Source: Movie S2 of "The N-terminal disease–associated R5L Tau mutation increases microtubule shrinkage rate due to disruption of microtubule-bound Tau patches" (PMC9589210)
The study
The authors rebuild microtubule assembly outside cells from purified proteins and compare normal (WT) Tau with R5L-Tau, which carries a mutation in the N-terminal projection domain linked to progressive supranuclear palsy. They ask how the mutation affects Tau's regulation of microtubules.

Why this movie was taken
It is the R5L-Tau example of the microtubule dynamics assay; a separate movie shows WT-Tau. Microtubules grow from stabilised GMPCPP seeds (magenta, Alexa 647) fixed to the glass by antibody. The dynamic microtubules are green (5 µM bovine brain tubulin, 5% Alexa 488-labelled). The 750 nM R5L-Tau is unlabelled, so it is not seen. Single panel, TIRF microscopy at 37 °C, imaging begun after a 10 min incubation, one frame every 2 s (181 frames in the file). No clock is printed. Scale bar 2 µm. The paper does not say what the large round green object or the scattered magenta specks are.

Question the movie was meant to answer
How do the two ends of a microtubule behave over time in the presence of R5L-Tau?

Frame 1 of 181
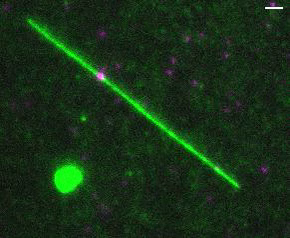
A single microtubule has been rebuilt here from purified parts. A short GMPCPP seed, which hydrolyses its nucleotide very slowly and so stays stable, is the template. GTP-tubulin adds to both of its ends, normally faster at the plus end, where β-tubulin is exposed. GTP is hydrolysed after incorporation, so a growing end survives only while it keeps a stabilising cap; losing the cap triggers catastrophe and rapid shortening, which rescue can reverse. Tau binds along the lattice and in other work promotes growth and restrains disassembly. The unlabelled R5L-Tau can only be judged by what the ends do, and the R5L change lies in the projection domain, outside the microtubule-binding repeats.

After the 10 min incubation, the polymer is already about 30 µm long. Labelled tubulin extends roughly 10 µm from one side of the bright seed and 20 µm from the other, so both ends have assembled, at only 5 µM tubulin. The longer arm is probably the plus end, but length alone cannot prove polarity, because a past catastrophe could have shortened either arm. A faint seed-channel spot near the longer arm's tip could be a second seed fragment or a stuck speck. One frame cannot show whether either end is growing, paused or shrinking.

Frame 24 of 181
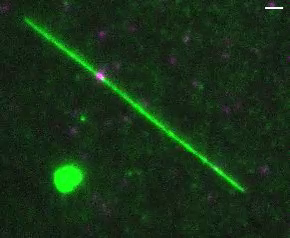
Both ends are holding on to their polymer, and both have added tubulin. Over 46 s the longer arm's tip gains about 0.7 µm measured from the seed, roughly 1 µm/min, or some 25 dimers per second across an assumed 13 protofilaments. The faint seed-channel spot keeps its place while the tip moves away from it, so this is assembly at the end rather than the filament sliding. Growth is uneven: the end hardly advances for the first 16 s, then lengthens steadily. The brief sideways shift of the tip early on is probably thermal bending of a loosely held end.

The shorter arm gains about 0.3 µm, nearly all of it in the first half of the interval, then pauses. The net gain is therefore larger on the longer arm, which gives only modest support to the guess that it is the plus end. Neither end shows catastrophe, so both are probably still capped or stabilised by lattice-bound R5L-Tau, but this movie alone cannot separate Tau's contribution from tubulin's.

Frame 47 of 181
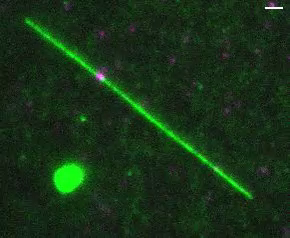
The two ends now part ways: the longer arm keeps growing while the shorter one goes through a brief catastrophe and rescue. The longer arm's tip adds about 1.1-1.2 µm in 46 s, roughly 1.5 µm/min or 40 dimers per second across an assumed 13 protofilaments, against about 1 µm/min before. The seed and the faint spot near the tip stay put, so the gain is tubulin added at the end. Because tubulin concentration probably changes little over this time, the variation in rate probably reflects fluctuating tip structure and cap size.

The shorter arm holds for a few seconds, then loses about 0.5-0.6 µm within 6 s, near 6 µm/min. Its outermost stretch disappears altogether rather than dimming or bending. After about 10 s with little change it regrows about 0.45 µm in 26 s, roughly 1.1 µm/min. Abrupt loss followed by slower regrowth suggests that this end lost its GTP cap, peeled back a short way and was capped again. Lattice-bound R5L-Tau could have stopped the loss about 10 µm from the seed, but a GTP-tubulin remnant in the lattice would look the same.

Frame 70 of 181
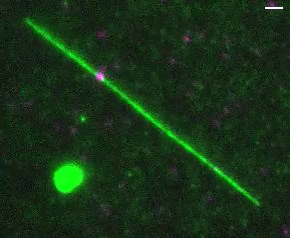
The longer arm keeps assembling, but in a slow spell followed by a fast one. Its tip gains about 1.2-1.3 µm over 46 s: well under 1 µm/min for the first 22 s, then slightly over 2 µm/min, while the seed and the faint spot behind the tip stay fixed. Tubulin is added faster than it leaves overall, and the cap has probably been renewed throughout. Since the first frame this end has grown about 3 µm in 138 s without catastrophe. That fits R5L-Tau still supporting growth, though only the WT and no-Tau comparisons could show how much.

The shorter arm has a second abrupt loss at the start of the interval, about 0.4 µm within 4 s. It stays short for some 20 s, then regains about 0.3 µm and finishes near where it began. Both losses stopped at nearly the same place, about 10 µm from the seed. A stable patch of lattice there, whether dense in R5L-Tau or holding GTP-tubulin, could explain this, but two events may agree by chance. Repeated small catastrophes and rescues therefore hold this end near one length, while the longer arm, still probably the plus end, grows on.

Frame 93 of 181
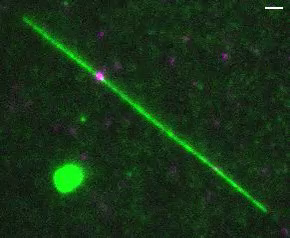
The longer arm is still assembling. Its tip gains about 1.0 µm in 46 s, or roughly 1.3-1.4 µm/min, and then nearly stalls for the last 8-10 s. This end has now added about 4 µm in just over 3 min with no catastrophe, so GTP-tubulin is probably arriving fast enough to keep renewing its cap.

The shorter arm is growing again after its two setbacks. Its tip changes little for about the first 30 s, then moves away from the stationary seed by 0.3-0.4 µm in the last 16 s, close to the longer arm's pace. It passes the length from which it last shrank, so that end has recovered a working cap and can still add tubulin in bursts. Lattice-bound R5L-Tau may help both ends persist, but its share cannot be separated here.

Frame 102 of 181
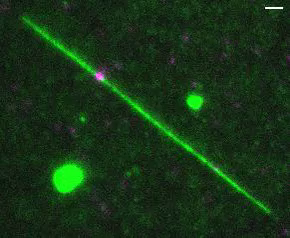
The longer arm keeps growing at its established pace. Its tip gains about 0.4-0.5 µm in 18 s, roughly 1.5 µm/min, with the seed and the faint spot fixed, so its cap is probably still being renewed. The shorter arm ends at most 0.2 µm longer, within the noise; it has not lost its earlier small gain, but slow growth there remains unproven.

The new event is away from the polymer. A bright round body, absent 6 s earlier, appears about 4 µm from the longer arm and widens from about 1 to 1.8 µm in 2 s. That is probably too fast for assembly on the spot from 5 µM tubulin. More likely, an existing tubulin-rich body settled into the thin TIRF-illuminated layer and perhaps spread on the glass. It could be an aggregate or a Tau-tubulin condensate; Tau forms condensates that concentrate tubulin in other work, but Tau is invisible here. No microtubules emerge from it, and the neighbouring microtubule shows no response.

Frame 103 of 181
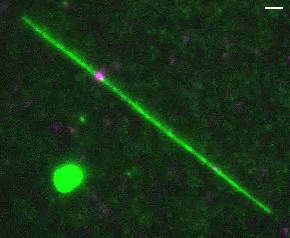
The round tubulin-rich body has left the imaged layer: it is gone within 2 s, leaving no remnant on the glass and no nearby fragment or haze. This corrects my suggestion that it settled and spread. It was probably drifting through solution, and its apparent widening came from moving closer to the glass, since TIRF lights only the lowest 100-200 nm or so. A particle this size can diffuse about 1 µm in 2 s, enough to carry it out of view, whereas dissolving or bleaching completely in that time is unlikely. The other large round body stays put, so that one is probably stuck to the surface. Whether either is an aggregate or a Tau-tubulin condensate remains open.

The microtubule did not respond to the visit. Its lattice is unbroken and both tips are in place; at about 1.5 µm/min the longer arm would add only 0.05 µm in 2 s, too little to detect, but catastrophe is not evident at either end.

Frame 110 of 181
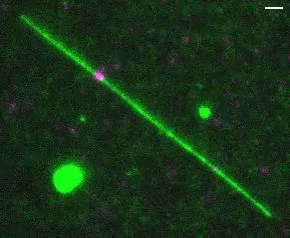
A round tubulin-rich body is back in the thin TIRF layer. Apart from a faint patch of tubulin signal 2 s after it left, nothing is seen until it appears within 2 s at about 1.3-1.5 µm across, again roughly 4 µm from the longer arm. This second abrupt arrival supports a particle moving in and out of the illuminated layer rather than one assembling there. It could be the same body returning, perhaps loosely tethered, or another from solution; no microtubule grows from it.

The longer arm adds another 0.2-0.3 µm in 14 s, consistent with its earlier pace. Its outer stretch also swings sideways, probably thermal bending of a loosely held end, which makes the gain less exact. The shorter arm adds about 0.2 µm in the same time, steadily and at nearly the same rate, so for the moment both ends are assembling. Growth rate over a few seconds is therefore a poor guide to polarity here. Neither end shows catastrophe, so both probably remain protected by caps, lattice-bound R5L-Tau, or both.

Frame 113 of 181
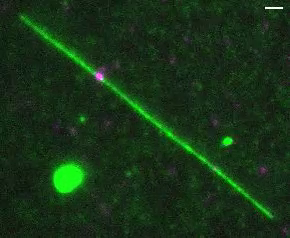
The round tubulin-rich body is wandering freely through the solution rather than belonging to the microtubule or the glass. It leaves the TIRF layer within 2 s, stays out for the next sampled moment, and a similar body then appears about 4 µm from the last position, some 3 µm from the longer arm. A free particle about 1 µm across could diffuse roughly this far in 6 s, so one body could have made the trip, though a second one is equally possible. The displacement weakens my suggestion of a loose tether. The new body looks slightly smaller and elongated, which could reflect its height above the glass or motion during exposure as well as its true shape.

The longer arm's tip lies about 0.2 µm farther out, near the noise but consistent with continued assembly at about 1.5 µm/min. The shorter arm does not measurably change. Neither end shows catastrophe, and nothing suggests that the passing body feeds or disturbs the polymer.

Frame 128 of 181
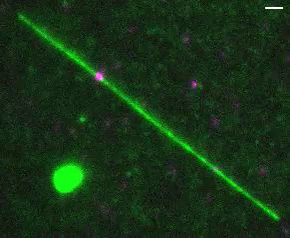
The longer arm keeps adding tubulin but is beginning to slow. Its tip gains about 0.6 µm from the fixed seed in 30 s, nearly half of it in the first 10 s; over the last 20 s it grows at only about 0.8 µm/min, against about 1.4 before. The total still exceeds 5 µm in just over 4 min with no catastrophe. The slower addition could reflect a changing tip structure, and falling free tubulin cannot be excluded. The outer stretch flips sideways by 0.3-0.4 µm several times in the first 10 s and then settles on one side; this is probably thermal bending of a stretch not held to the glass.

The shorter arm ends about 0.1-0.15 µm longer, so it too grows more slowly than in the previous half minute, but it has not shrunk back.

The roaming tubulin-rich body is gone within 2 s and does not return, as expected of a particle drifting in solution. A seed-channel speck flashes twice at one place away from the polymer, a few seconds apart. It may be a seed fragment or labelled tubulin on the glass, but no microtubule grows from it.

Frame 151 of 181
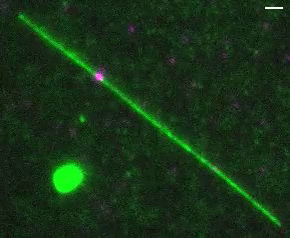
The longer arm is still assembling, but clearly more slowly. Its tip gains only about 0.4 µm from the fixed seed in 46 s, roughly 0.6 µm/min, less than half its rate through most of the movie, so the slowing that began in the previous interval has continued. It has not shortened, and after 5 min its total gain is about 6 µm without catastrophe. The slowdown could be normal fluctuation in tip structure, since growth was similarly slow at the very start; falling free tubulin is possible but unproven.

About 20 s in, the outer stretch swings sideways by roughly 0.4 µm and stays there, while the lattice at the faint spot holds still. The free end probably bent thermally and then caught on the surface, or is fluctuating slowly.

The shorter arm makes almost no net gain, so it has paused after its recent growth. The off-polymer seed-channel speck vanishes, returns at the same place and vanishes again, so blinking of stuck Alexa 647 is more likely than a new landing.

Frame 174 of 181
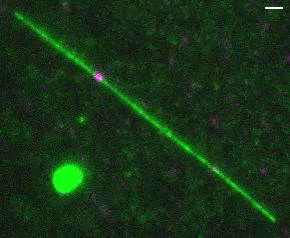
The longer arm has had its first catastrophe in this movie, and a rescue followed almost at once. After about 6 s of pause its tip draws back about 1.4 µm toward the fixed seed within 6 s, close to 14 µm/min, then stops. It regrows slowly for some 10 s and then faster, adding nearly 1 µm in 34 s, and ends about 0.5 µm short of where it began. The loss is well beyond tip noise, and the gradual regrowth argues against the end merely bending out of the TIRF layer.

The end probably lost its GTP cap, exposing GDP-tubulin lattice; the slowing over the preceding minute may have been an early sign. Rescue came some 24 µm from the seed, so the seed did not stop the loss. Lattice-bound R5L-Tau could have stopped it, as Tau favours rescue in other work, but so could a GTP-tubulin remnant: in other work islands of GTP-tubulin promote rescue (PMC7280784).

The shorter arm gains about 0.3 µm, most of it in a burst soon after the other end shrank, and then pauses. The two ends evidently behave independently, as separate caps would predict.

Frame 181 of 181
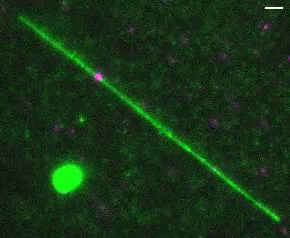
The shorter arm has probably entered catastrophe again just as the movie ends. Its tip holds steady for about 8 s, then draws back toward the fixed seed by about 0.5 µm in the last 4-6 s, roughly 5-7 µm/min. This resembles its two abrupt losses in the first 100 s in size and speed, and it erases the gain of the past minute. The likely cause is loss of that end's GTP cap, with GDP-tubulin peeling away. With only two or three frames of shortening, rescue cannot be judged.

Meanwhile the longer arm keeps recovering from its own catastrophe, adding about 0.3 µm in 14 s, close to its former 1.5 µm/min. Its outer stretch also swings sideways by about 0.4 µm, so if it had caught on the surface as I suggested, it has come loose.

One end therefore grows while the other shrinks, strengthening the case for independent caps. R5L-Tau permits long growth and rescue here but does not abolish catastrophe; its own contribution needs the comparison movies.

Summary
A single microtubule assembles from both ends of a fixed GMPCPP seed. GTP-tubulin adds at each end, and hydrolysis behind it leaves a GDP lattice that lasts only while the end is capped or otherwise stabilised. The movie covers about 6 min, after a 10 min incubation. The longer arm, probably the plus end, starts near 20 µm and elongates about 6 µm over the first 5 min. Its rate is near 1 µm/min at first, averages about 1.4-1.5 µm/min from roughly 46 to 230 s with slow and fast spells, then falls to about 0.6 µm/min. Soon after 300 s it undergoes catastrophe, losing about 1.4 µm in 6 s. It is rescued far from the seed and is regrowing at the end. The shorter arm, probably the minus end, starts near 10 µm and twice loses about 0.4-0.6 µm within 4-6 s (near 52 and 94 s), regrowing each time. It then gains about 1.2 µm in bursts and pauses, and is probably shortening again in the last 4-6 s. Unlabelled R5L-Tau presumably coats the lattice, but its binding is not seen.

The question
With R5L-Tau present, one end grows persistently with a single recovered catastrophe, while the other alternates growth, pauses and small, abrupt losses. Frames 1, 70, 103 and 128 show sustained elongation of the longer arm and a much smaller net gain at the shorter one. Between frames 24 and 70 the shorter arm shrinks and recovers twice while the longer arm grows; between frames 151 and 174 the longer arm shortens, then regrows; by frame 181 it is still growing as the shorter arm draws back. The ends therefore switch independently. The movie answers partly. It describes one microtubule, polarity is inferred, and so few catastrophes give no frequency. The matching WT-Tau movie shows one microtubule doing much the same: a longer arm growing near 1.1 µm/min, losing about 1 µm and recovering, then shrinking about 3 µm before the movie ends, and a shorter arm that loses nearly 1 µm and regrows. One example of each cannot show what R5L changes; that needs many microtubules and a no-Tau control.

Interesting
1. The longer arm was rescued about 24 µm from its main seed and nearly 8 µm beyond the faint seed-channel spot, so neither stopped the loss. The shorter arm's first two losses both stopped about 10 µm from the seed, hinting at a recurrent stable site. Bound R5L-Tau or a GTP-tubulin remnant could explain either. Rescue is fairly certain; its cause is open. Labelled Tau would show whether rescue sites coincide with dense Tau.

2. The longer arm slowed to about 0.6 µm/min for about a minute before catastrophe. A tapering tip or shrinking cap could explain this, but one event and similarly slow early growth make the link weak. Faster imaging with labelled EB protein, across many catastrophes, would test it.

3. Round tubulin-rich bodies drifted through the TIRF layer around 200-225 s, and a larger stuck one visibly nucleated no microtubules. They could be Tau-tubulin condensates or inert aggregates; I cannot choose. In other work Tau droplets recruit tubulin and microtubules can grow from them (PMC8197432), which is not seen here. A small bright body also appears briefly in the WT movie, so such particles need not be specific to R5L. Labelled Tau, bleaching recovery and omission of Tau or tubulin would help separate these.

